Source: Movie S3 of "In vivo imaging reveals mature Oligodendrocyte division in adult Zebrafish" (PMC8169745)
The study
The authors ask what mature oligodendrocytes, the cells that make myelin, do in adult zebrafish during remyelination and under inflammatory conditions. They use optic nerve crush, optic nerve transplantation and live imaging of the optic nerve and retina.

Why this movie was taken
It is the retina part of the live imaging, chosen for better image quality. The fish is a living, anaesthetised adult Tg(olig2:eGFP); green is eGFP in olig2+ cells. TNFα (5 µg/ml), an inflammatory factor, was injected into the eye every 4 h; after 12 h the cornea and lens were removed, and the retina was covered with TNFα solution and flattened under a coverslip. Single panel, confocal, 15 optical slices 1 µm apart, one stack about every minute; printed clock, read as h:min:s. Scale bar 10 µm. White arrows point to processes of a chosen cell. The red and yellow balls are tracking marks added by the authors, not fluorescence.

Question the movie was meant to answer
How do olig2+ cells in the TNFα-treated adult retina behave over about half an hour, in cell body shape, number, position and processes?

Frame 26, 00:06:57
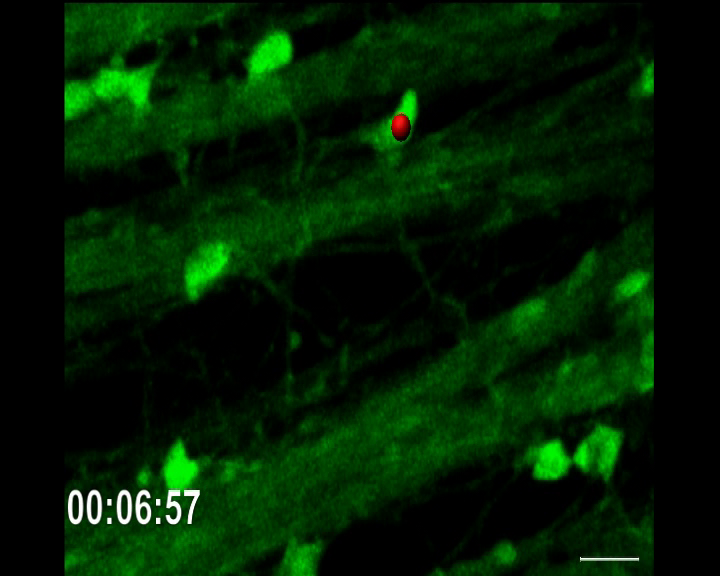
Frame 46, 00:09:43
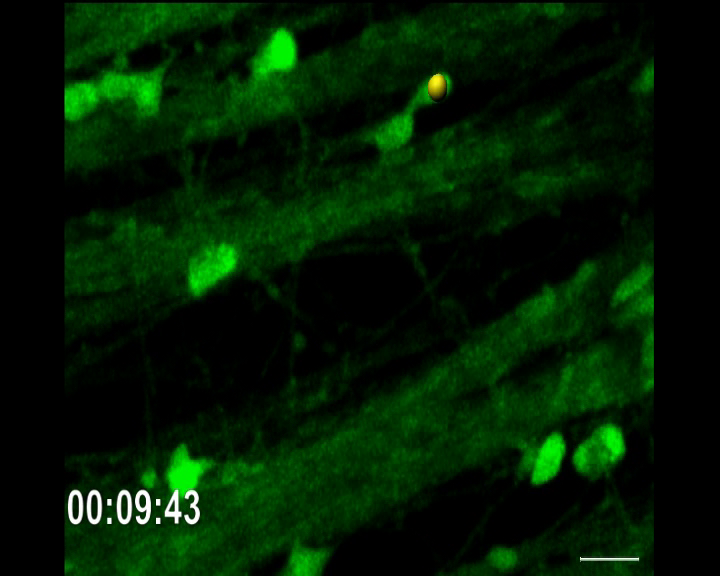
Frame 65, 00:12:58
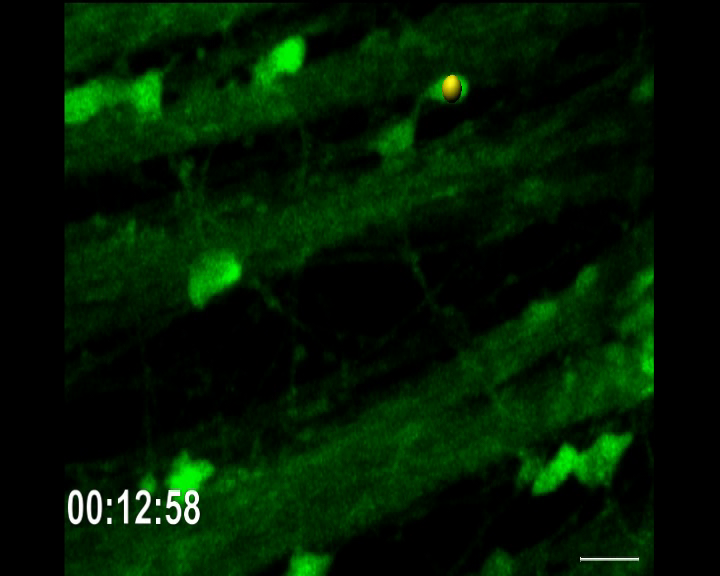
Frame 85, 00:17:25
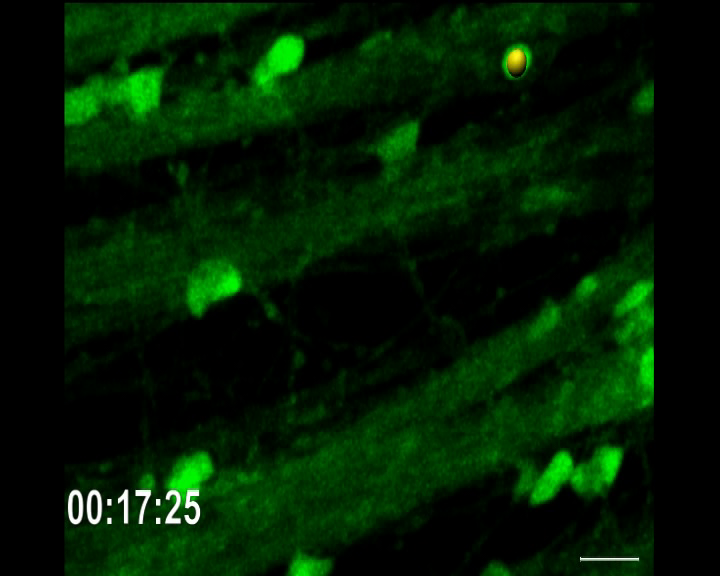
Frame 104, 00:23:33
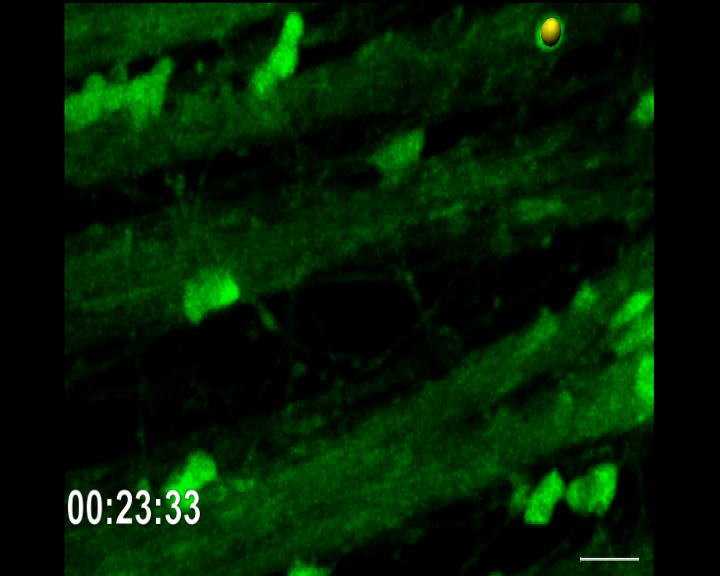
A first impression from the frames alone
Two olig2+ cells follow the same sequence: slim lobe, dumbbell, neck, two separate eGFP-filled bodies, without clear rounding first. Seen: the marked cell puts out a slim lobe between 00:04:33 and 00:06:57, becomes a dumbbell by 00:09:43, draws the neck into a thread by 00:12:58 and has no clear tether by about 00:14:03-00:15:15. The upper cell has a slim lobe at 00:23:33, a dumbbell at 00:24:38-00:27:33 and a gap from 00:28:38 that persists to the end. Knowledge: a dividing cell usually rounds up first, and daughters often keep a midbody bridge for longer than a few minutes. Mature oligodendrocytes are generally considered post-mitotic and sessile. Inference: this could be atypical division of an olig2+ cell in inflamed adult retina, a cell body pulling out of its anchored cytoplasm, or two closely apposed cells parting. Repetition within half an hour makes a chance event less likely.

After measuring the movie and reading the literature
Two green glia each release a mobile body
In one inflamed adult zebrafish retina, two green glial cells each stretched, thinned at the neck and became two separate bodies within half an hour; the paper calls the first case cell division, but this single-colour movie cannot show whether either cell divided, lost its cell body or simply parted from a neighbour.

What cannot be decided comes first. Division or not turns on where the nuclei go, and the movie has one cytosolic colour in projection, no nuclear marker and no vehicle control. My own attempt at a structural test also failed its control, as set out below.

What is seen. In one TNF-treated adult retina, 2 olig2+ cells run the same course. The marked cell puts out a bright lobe by 06:57, becomes a dumbbell, draws a thread and has parted by about 14-15 min. The solitary cell above it shows a lobe at 22:28, a neck narrowing from 3.4 to 1.4 um and a gap by 28:38 that lasts to the end. Drift is common to the field and cannot explain 35 um of relative travel by the marked product. The upper split falls on a large drift step, but its neck had been thinning beforehand. The first reader's description stands, with one difference between the cells: the marked product travels at about 1.55 um/min, the upper one at only about 0.4.

What it means. The paper reads the marked case as asymmetric division. Against that, the upper cell never rounds in view, and its signal moves through a plane fixed in the tissue, from 3 to 54% over eight stacks, as if contents were passing through a pore. The marked cell is a bright oval with a dim tail at time zero, and its tail-side body stays behind. In favour of division, the upper cell is nearly uniform in its first five stacks, its products end almost equal at 54:46, and the two bodies look continuous until they part. The dim tail that appears in the upper cell about 12 min before its lobe looked like strong evidence for two pre-existing parts, but 1 of 3 neighbouring bodies that did not split shows the same contrast, so I no longer lean on it. The lower-right pair shows that gaps between touching cells open and close without division. I put non-mitotic separation at about 52% and division at about 35%.

Repeats. Both optic-nerve movies contain one parting each, in minutes, without TNF; dependence on TNF is untested.

Known or not. The marked cell is the source paper's main result, and its unlikeness to larval progenitor division is stated there. The second cell is visible in Fig 4a at 23:33 but not mentioned in the text read, and does not match the second plotted pair. Fig S3 shows an invasive, flattened preparation, which keeps stress explanations open. What is new is one extra event and the finding that this movie does not settle division.

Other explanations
1) Division of an olig2+ cell (the authors' reading, asymmetric, for the marked cell), about 35%. For: neck thins to a thread, two lasting bodies, near-equal upper products, processes retained in Fig 4a, uniform upper cell at the start, one BrdU+ olig2+ cell in Fig 4f-i. Against: no rounding or chromosome figure seen, no lasting bridge, dim tail before the lobe, BrdU is another, fixed cell and shows DNA synthesis only. Mitosis before the movie with late abscission is not excluded. S1's parting in about 1 min is too fast for a whole mitosis but not for its last step. 
2) GFP-laden phagocyte leaving an oligodendrocyte, about 8%. For: compact shape and speed of the marked product, invasive inflamed preparation (Fig S3b). Against: diffuse bright eGFP rather than puncta; slow upper product; no phagocyte marker. 
3) Blebbing or fragmentation of a stressed cell, about 4%. For: cornea and lens removed, retina flattened. Against: both bodies keep eGFP and the marked product moves steadily over 20 min. 
4) Drift, focus or projection artefact, about 1%: excluded for the marked cell by 35 um relative travel; for the upper cell the split falls on a drift step but the neck thinned before it.

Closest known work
Nearest and only paper opened: PMC8169745 (source). Same: the marked cell and its whole sequence, with a lack of larval-type rounding acknowledged. Differs: it concludes asymmetric division, and does not mention the second cell in the text read. Left as new: 1 further unreported event in the same field, and measurements showing the movie does not settle division. 
Not opened: Kirby 2006 (known only from the source's citation), larval OPCs retract processes and round up; PMC3062553 (listing only), soma translocation in migrating neurons; PMC10820749 (listing only), Muller glia to microglia transfer in larval retina, bears on the phagocyte rival; PMC7292648 (listing only), mouse oligodendrocytes regenerating from progenitors. No independent report found in 9 searches, which match titles and abstracts only.

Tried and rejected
Bright/dim structure as proof of two parts: rejected after the control, 1 of 3 non-splitting bodies matched it. Neck share with a moving plane: replaced by a fixed plane. Ball tracker first failed, replaced. A check failed on landmark segmentation; local texture registration was used instead. Neck fit at frame 123 failed and was dropped. Marked-cell brightness before frame 33: ball leaves only 21-30% visible. Marked-cell lower-body areas after frame 103 depend on threshold and are not used. Upper summed signal (335 thousand at frame 28, 368 at 103, 291 after the split) is roughly conserved, which every explanation predicts. The mid-left comparison body touches bright tissue in early stacks, so its early areas are small and less reliable.

